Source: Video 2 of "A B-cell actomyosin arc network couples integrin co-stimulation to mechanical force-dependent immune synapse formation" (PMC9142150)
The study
The authors use super-resolution imaging of mouse primary B cells on activating surfaces to ask whether ligating the B-cell integrin LFA-1 with its ligand ICAM-1 affects actin at the immune synapse, the contact face between the B cell and an antigen-bearing surface. They divide the synapse into an outer (dSMAC), a middle (pSMAC) and a central (cSMAC) zone.

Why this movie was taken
It shows the condition with both stimuli, on glass coated with anti-IgM (engages the B-cell receptor) and ICAM-1; a companion movie shows anti-IgM alone. Spleen B cells express GFP-F-Tractin (green), a live reporter of F-actin. No drug is stated. Two panels, one cell each: left (2A), Airyscan, every 2 s, clock 00:00 to 02:00 (min:s); right (2B), TIRF-SIM, every 5 s, clock 00:00 to 05:00 (the caption says 600 s). The panels therefore run at different real speeds. Played at 10 fps. Scale bars 5 µm.

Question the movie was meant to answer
How is F-actin organised across the synapse when both receptor and integrin are engaged, and how does it change over time?

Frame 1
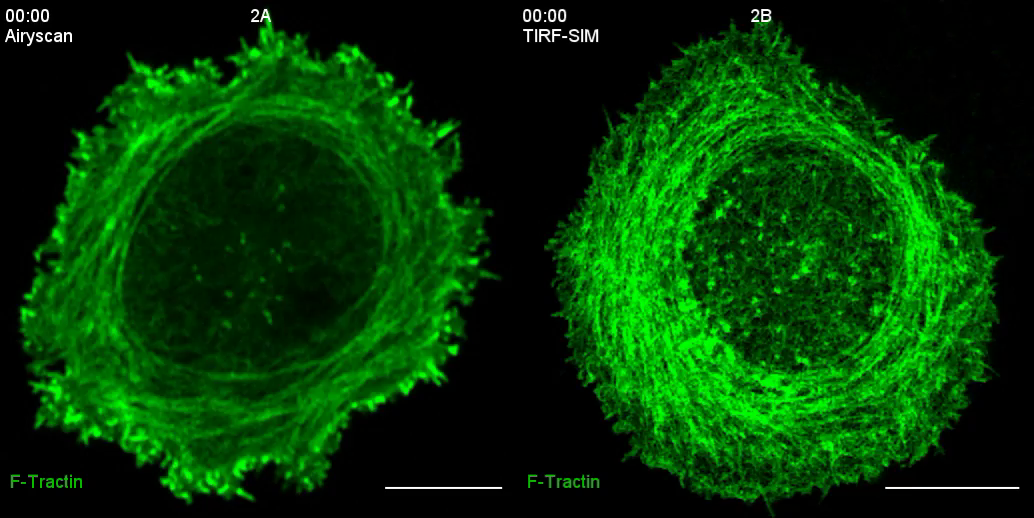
Each B cell has already spread on the glass and sorted its F-actin into concentric zones, so the movie begins with an established synapse. Anti-IgM engages the B-cell receptor, which signals for actin assembly and spreading, while ICAM-1 engages LFA-1, an integrin that links the substrate to the cytoskeleton.

F-Tractin, which reports F-actin, shows an outer dSMAC edged with short spikes, bright in the Airyscan cell. In other spreading lymphocytes such a rim is a branched, Arp2/3-built network pushing on the membrane. Inside it, in the pSMAC, filaments bundle into long arcs running roughly parallel to the cell edge and encircling the centre. In T cells, similar arcs are made by formins and contracted by myosin II, sweeping receptor clusters inward; myosin is not labelled here, so contraction is only a guess. The arcs enclose an actin-poor cSMAC holding scattered puncta and, in the TIRF-SIM cell, a fine meshwork. That cell's arc band is broad and uneven, thicker on one flank. These are different cells and optics, so their brightness cannot be compared.

A still frame cannot show flow. The question is whether actin moves from rim to arcs to centre, and whether the arcs persist by turnover. LFA-1's contribution needs the anti-IgM-only movie.

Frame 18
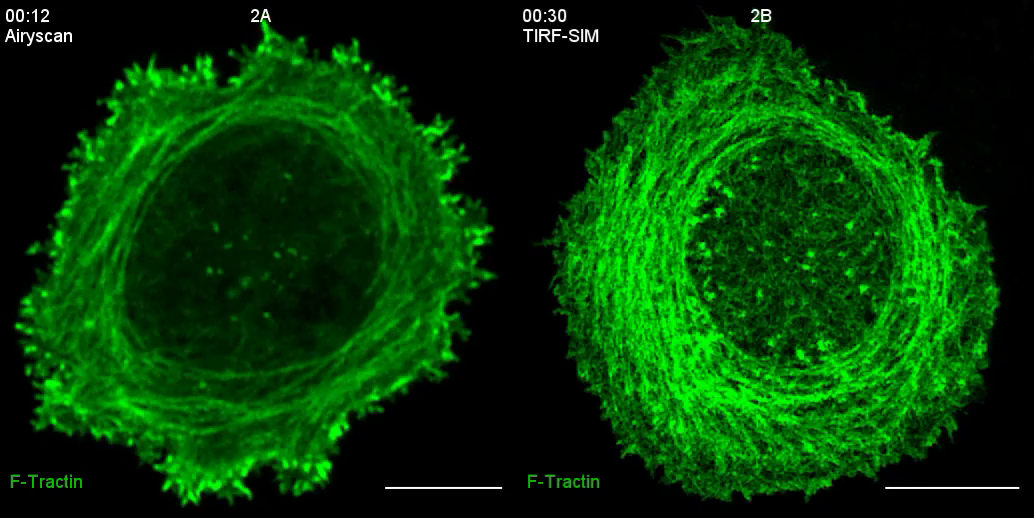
Both synapses hold their layout while actin flows inward through it. In the TIRF-SIM cell, 30 s brings almost no change in cell outline or cSMAC size, yet the pSMAC arcs slide toward the cSMAC, at roughly 10 nm/s beneath it and about half that on the thick flank. The flow ends at the cSMAC border; the central meshwork does not join it. Arcs must therefore be supplied from outside and lost at that border at similar rates. Along one side, a clumped, tangled stretch gives way to more distinct, parallel arcs as new ones arrive. Myosin II probably pulls them, but it is not labelled.

The cSMAC puncta change faster, many appearing, fading or shifting between successive TIRF-SIM frames, and several sit just inside the arcs. They are probably short-lived branched-actin foci; in other B-cell work, Arp2/3-built foci take part in antigen uptake (PMC6917489), which is not tested here.

The Airyscan cell's arcs also creep inward, at a few nanometres per second, while features in its dSMAC run back from the edge at about 30 nm/s. That fits continued assembly at an edge making no net advance. T-cell synapses also flow at distinct rates in these two zones (PMC5560663).

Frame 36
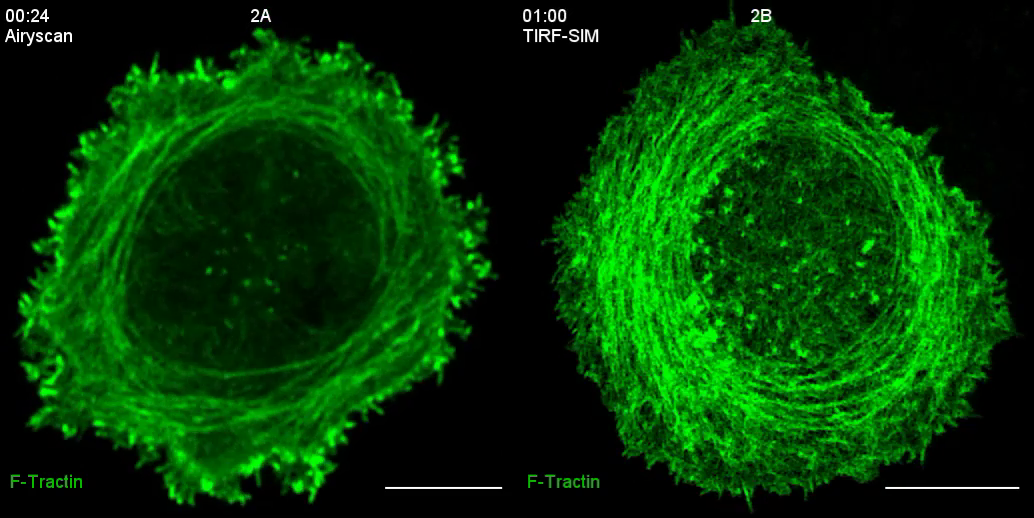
The synapse keeps its zones while inward flow reorganises the pSMAC arcs unevenly. In the TIRF-SIM cell, a compact arc bundle beneath the cSMAC opens over 30 s into a looser set of separate, roughly concentric arcs, and these slide inward at about 10 nm/s, faster in mid-zone than at the inner edge. The cSMAC boundary shifts far less than the arcs reaching it, so arcs must be disassembling there about as fast as new ones arrive. The slowing also means arcs are packed together before they are lost.

At the arcs' inner edge, one dense actin clump stays near the same spot throughout while neighbouring arcs are redrawn, so not all actin accumulations are as brief as the cSMAC puncta. This one may be an arc tangle or a patch held by substrate contacts, but neither receptors nor LFA-1 are labelled.

The TIRF-SIM cell pushes out modestly along one flank, so its edge is locally active with little net spreading yet. The Airyscan cell's main arcs persist while creeping inward, including a thin one along the lower cSMAC border, and its rim spikes keep reshaping, so its edge remodels faster than its arcs.

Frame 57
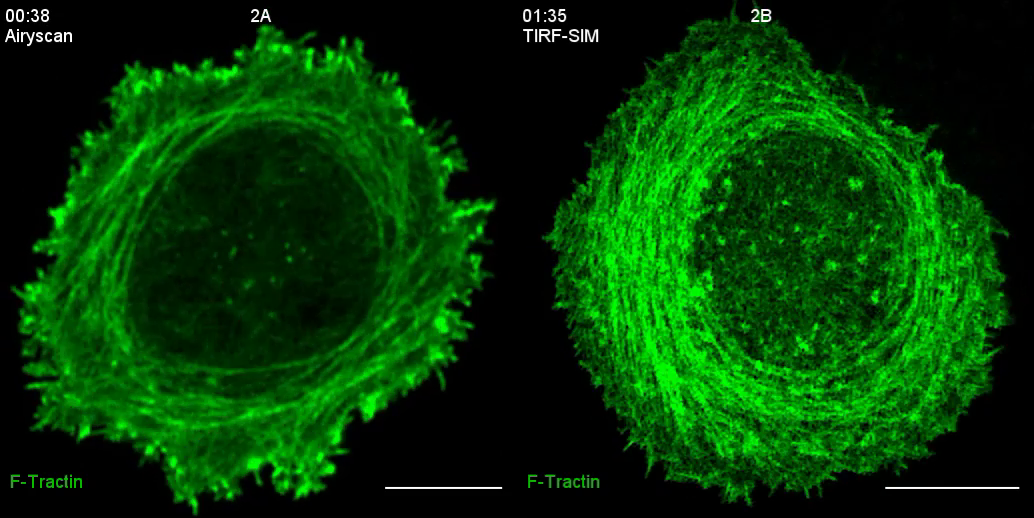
The TIRF-SIM cell is renewing its pSMAC without resizing it. The dense clump at the arcs' inner edge breaks up within about 10–15 s, and long, nearly parallel bundles run through that flank by 01:35. This corrects my suggestion of a lasting, substrate-held patch: the clump was temporary, more like a local tangle. Its actin may have been disassembled or drawn into arcs; F-Tractin cannot tell which. Below the cSMAC, the well-separated arcs give way to finer, more closely packed ones, so the loosening I described was temporary too. These arcs continue to move inward at about 10 nm/s while the cSMAC boundary hardly shifts, so actin is crossing the pSMAC rather than rearranging in place.

The cSMAC foci have mixed lifetimes. Many change within 5 s, but one cluster at its lower margin lasts roughly 25 s or more before thinning, perhaps through repeated branched-actin assembly.

The Airyscan cell keeps its main arcs, still creeping inward, while its dSMAC extends a pointed tuft on one flank, a local protrusion without general spreading.

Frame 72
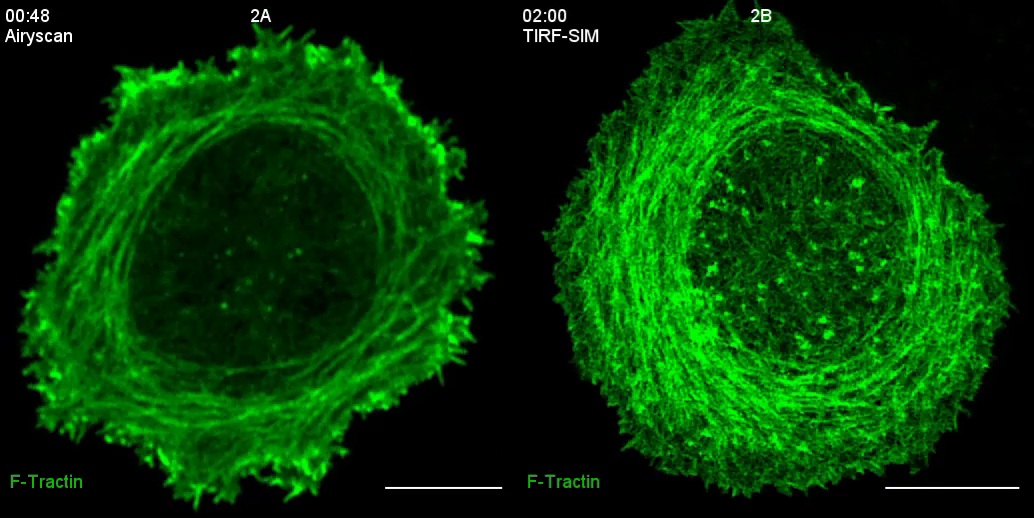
The TIRF-SIM cell keeps dismantling and rebuilding its pSMAC bundles as they are swept inward. The long, nearly straight bundle along one flank breaks into finer, more curved filaments by about 01:50, while arcs on that flank advance at about 4 nm/s. At the arcs' inner edge, a remaining clump shrinks to a wisp by 01:45, while a new one forms slightly further along the same edge and lasts to 02:00. Recurrence there weakens my reading of the clump as a single, one-off tangle: arriving arcs probably crowd or buckle where the flow stops, though fresh local assembly would look the same.

In the cSMAC, actin foci become somewhat more numerous and brighter, so assembly there varies over tens of seconds. A focus at the lower margin stays in place throughout these 25 s, so some foci outlast the thinning I noted.

The Airyscan cell pulls back its pointed tuft, leaving a blunter edge, while its main arcs persist. Protrusion and retraction thus roughly cancel over these seconds, holding the synapse's size.

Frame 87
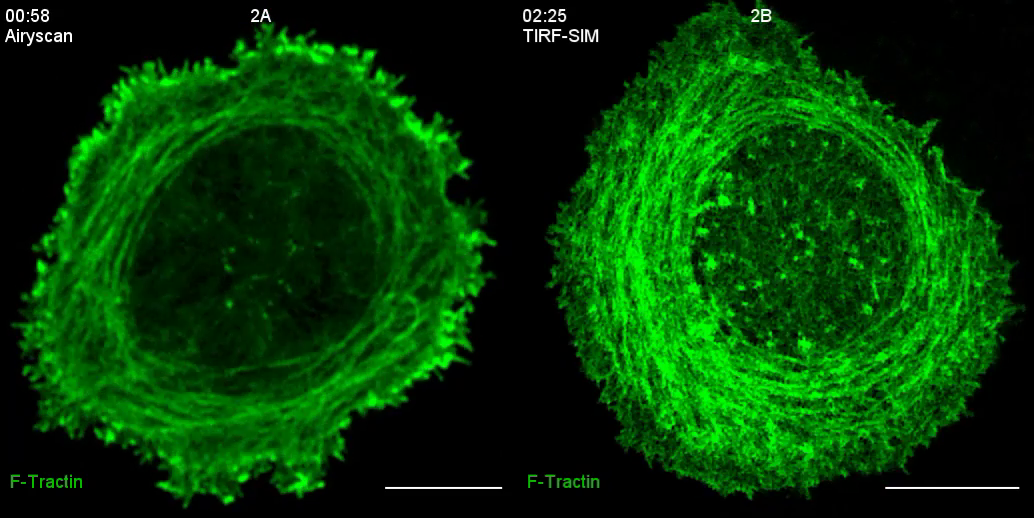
The TIRF-SIM cell shifts where its cSMAC builds actin while arcs keep flowing inward around it. Foci multiply near the centre by about 02:10–02:15, some in small loose rings, then thin out there and become prominent along the margin beside the thick arc flank by 02:25. The lower-margin focus is largely gone by 02:15–02:20 and bright again at almost the same site by 02:25. This looks more like staggered assembly and disassembly than migration, and the returning focus fits renewed assembly at one place.

Along that flank, a narrow actin-poor gap opens between the arcs and the central meshwork by 02:05 and lasts to 02:25. Local disassembly or arcs pulling free of the mesh could produce it, but so could membrane lifting out of the thin TIRF layer. Just below, the crowded clump lasts until about 02:20, then thins, while the arcs beneath the cSMAC stay closely spaced and advance at roughly 8–10 nm/s.

The Airyscan cell's main arcs move inward slowly while its rim spikes reshape. In its pSMAC on one flank, midway between rim and cSMAC, an arc begins to bend out of line by about 00:54 and bows into a hook by 00:58.

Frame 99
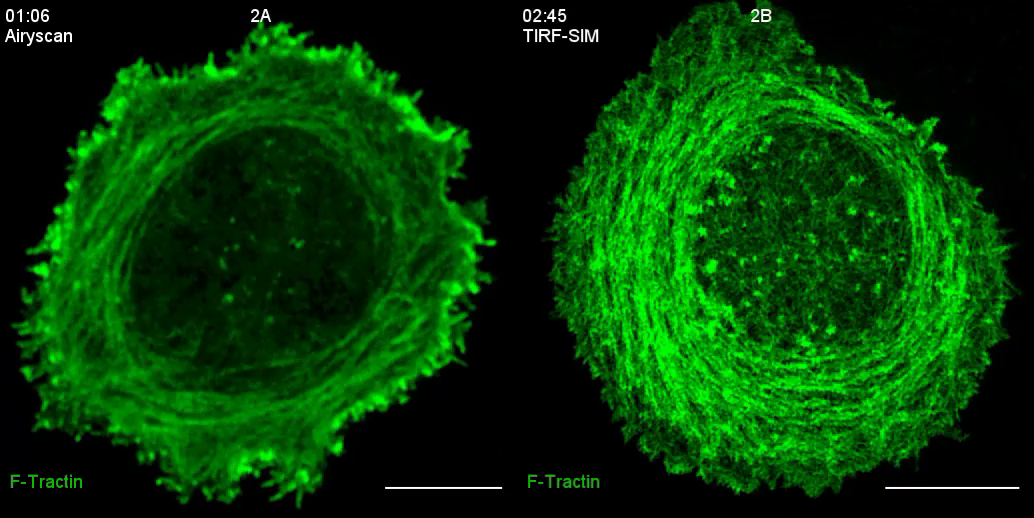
Arcs can buckle well before they reach the cSMAC. In the Airyscan cell, the bent arc midway across the pSMAC closes into a nearly complete ring by 01:02–01:04, about 2 µm across, and is fainter by 01:06, while its neighbours stay straight. A filament bundle that curls like this has probably been compressed or lost tension along its length, since loss of focus would not bend it. A thin arc at the lower cSMAC margin, which has crept inward about 0.4 µm since the start, is dimming and losing one end, as expected of an arc dismantled where the flow ends.

In the TIRF-SIM cell, the arcs below the cSMAC become more clearly separated by 02:40–02:45 as they move inward, again with little change in cSMAC size. The gap I described beside the thick flank partly fills by 02:35, so it was temporary. The lower-margin focus remains bright and elongates toward the innermost arcs. A small central ring of foci disperses by 02:35, while other foci keep turning over.

The TIRF-SIM cell is also spreading slowly: its upper margin, where the arc band is thinnest, has advanced by more than 1 µm since 00:00.

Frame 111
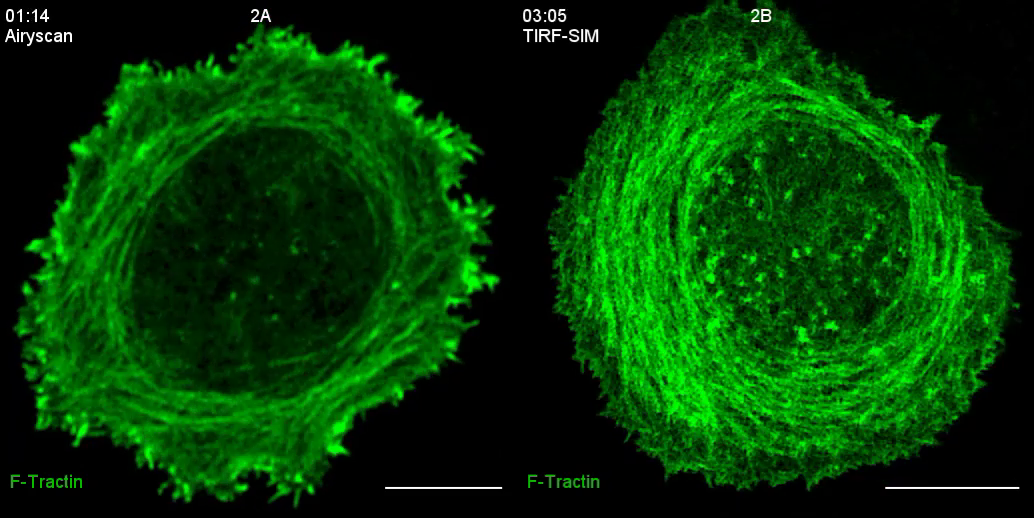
The TIRF-SIM cell tidies the inner face of its pSMAC. Along the thick flank, a slim bundle of arcs borders the cSMAC by 03:05, separated from the main band by a narrow actin-poor gap that sharpens from about 02:50. Bundle and gap drift inward together with the surrounding arcs, at about 6 nm/s, so the gap is a space between successive arcs rather than a fixed seam. Just below, the ragged clump at the arcs' inner edge shrinks and smoother arcs run there, so its actin was disassembled or drawn into alignment, perhaps by contraction. Meanwhile, actin becomes denser in the outer pSMAC at the end of that flank, where bundles converge. Beneath the cSMAC, the separated arcs return to close packing within 5–10 s.

The lower-margin focus stays in place for all 20 s, and another lasts similarly beside the thick flank. Sustained local assembly probably maintains both.

In the Airyscan cell, the curled loop fades by 01:08 and is gone by 01:10. Disappearance within seconds, without reopening, favours disassembly over straightening. The thin arc at its lower cSMAC margin survives along part of its length, and several central puncta fade.

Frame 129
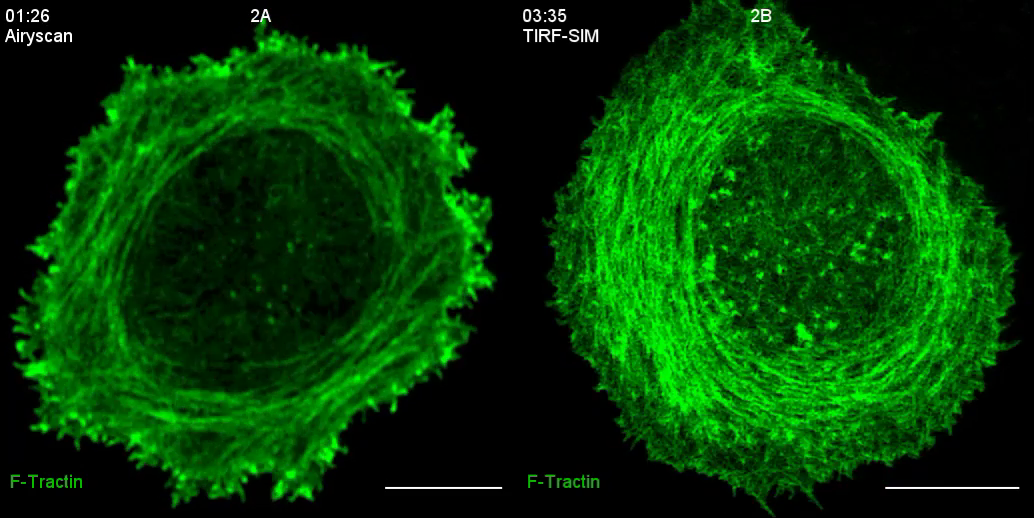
The TIRF-SIM cell smooths the inner edge of its pSMAC while actin stays dense further out. The dense patch at the end of the thick flank is compact until about 03:15, then stretches along the flank by 03:20–03:25 and is still dense at 03:35. Inside it, finer arcs sweep more continuously from the flank to beneath the cSMAC. Myosin-driven alignment probably contributes, but selective disassembly of misoriented filaments would look the same.

At the inner edge, a clump flares around 03:10 and frays into short filaments before smoother arcs replace it, so crowding there recurs. The slim inner bundle and its gap look blurred at about 03:20 and distinct again by 03:30, but they keep moving inward with the flow throughout, so this is continuing transport and not detachment and reattachment.

The lower-margin focus dims near 03:10, then becomes compact and brighter by 03:20–03:25, favouring renewed assembly at one site over an inert aggregate. Many central foci fade meanwhile.

The edge sends out a few thin spikes below. The Airyscan cell's main arcs persist, still creeping inward, while its rim spikes reshape.

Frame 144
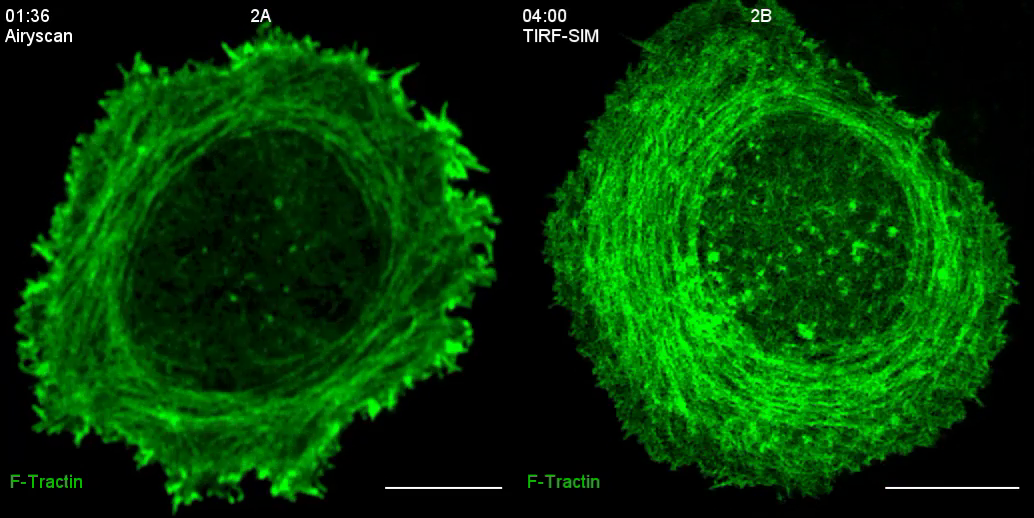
The TIRF-SIM cell again crowds actin at the inner edge of its pSMAC, just as the outer end of that flank loosens. The dense outer patch resolves into separate arcs by about 03:45–03:50. At the inner edge, short, disordered filaments appear by 03:50, project into the cSMAC by 03:55, and condense into a compact clump by 04:00. The patch cannot have supplied the clump: they lie more than 2 µm apart, and arcs on this flank flow at about 5 nm/s, or roughly 0.1 µm in this interval. The clump therefore comes from arcs already near the border, which bunch or buckle where the flow ends, or from local assembly. The slim inner bundle's gap narrows beside the new clump but remains open above it, still drifting inward.

The lower-margin focus shrinks slightly near 03:40 and is bright again by 03:45–03:50, a shallow dip that fits fluctuating assembly there.

The thin spikes below mostly retract by about 03:45. The Airyscan cell extends sharper rim spikes on one flank by 01:34–01:36. Its arcs persist, flowing inward on the opposite flank but nearly stalled beside these spikes.

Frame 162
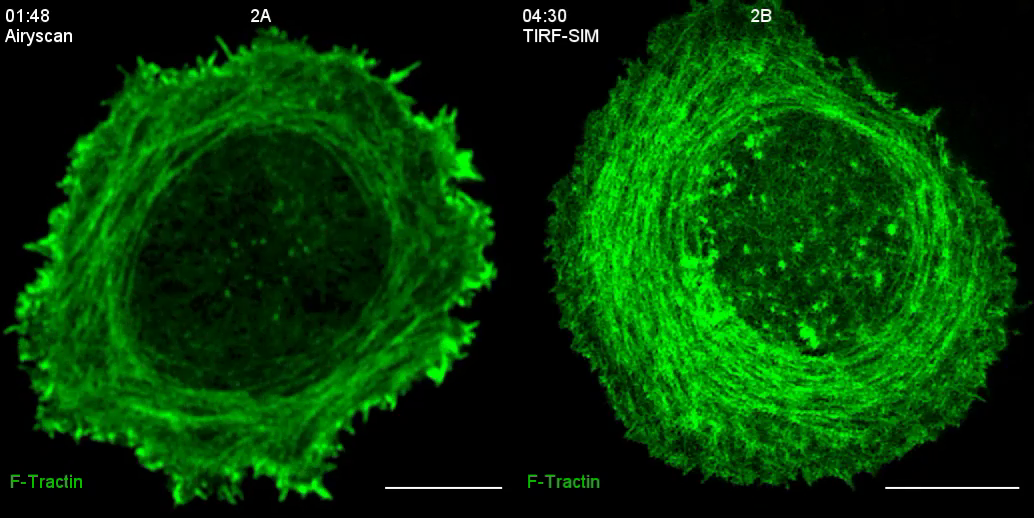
The TIRF-SIM cell keeps actin crowded along the pSMAC's inner edge for this whole interval, changing its form rather than clearing it. The clump at the bend stretches along the cSMAC margin by 04:10 and flattens against the arcs by 04:15–04:20. Crowding then sharpens again into two dense spots by 04:25–04:30, one at the bend and one further along the thick flank. Inward flow in this sector has risen from about 5 to 8 nm/s, and the arc border here has pushed into the cSMAC. Arcs thus seem to arrive faster than they are dismantled, though local assembly could also feed the crowd. Beneath the cSMAC, the arcs pack more closely from about 04:15.

The lower-margin focus dims at 04:05, then enlarges to a peak at 04:25–04:30. Together with its earlier fading and return, this supports repeated assembly at one site, but the dips are unequal in depth and spacing, so I see no regular rhythm. Foci also gather along the cSMAC margin beside the thick flank by 04:20–04:30.

The Airyscan cell's sharp rim spikes shorten and blunt by 01:48, while its main arcs persist.

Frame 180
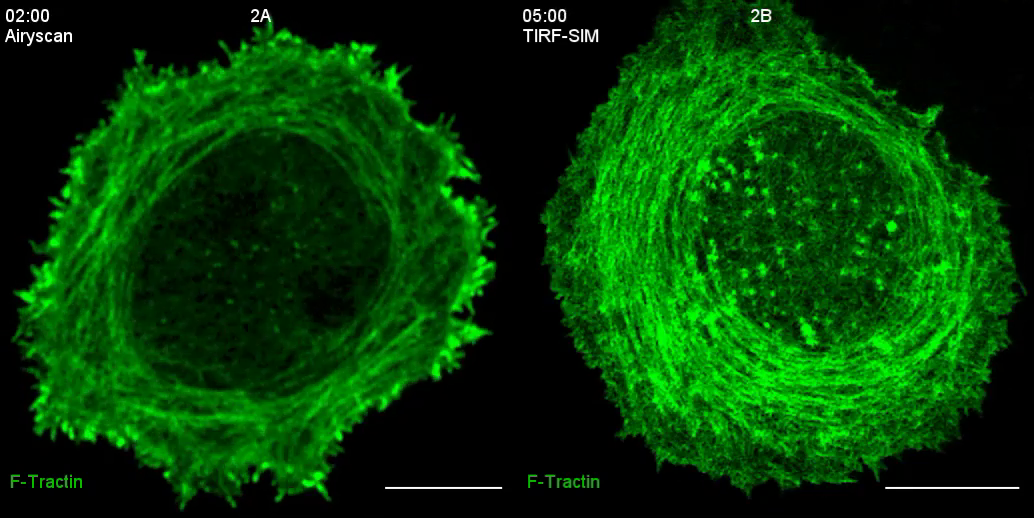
The TIRF-SIM cell clears the actin crowded along its pSMAC's inner edge and restores ordered arcs. The two dense spots lose their compact form by about 04:40–04:45, and by 04:55–05:00 a slim bundle with an actin-poor gap again borders the cSMAC there. The earlier slim bundle had been carried to the cSMAC edge, so this is probably the next arc in the flow, not the same one returning. Crowding was therefore a phase that disassembly could clear while arcs kept arriving, still at 7–8 nm/s on this flank. Smaller dense patches appear in the arcs on the opposite, lower flank by 05:00.

The lower-margin focus dims sharply at 04:40, stays faint for about 15 s and rebuilds by 05:00. This strengthens the case for repeated assembly at one site, but the prolonged dip argues against a steady rhythm. Several foci gather beside the upper thick flank by 04:55–05:00.

The Airyscan cell keeps its arcs, some now about 0.5 µm further in than at 00:00, while its rim spikes reshape. Both synapses end with the zones they began with, renewed by continuous inward flow. The TIRF-SIM cell has also spread, its footprint at least 8% larger, with its cSMAC shifted about 1 µm toward the advancing upper side. LFA-1's contribution cannot be read from this condition alone.

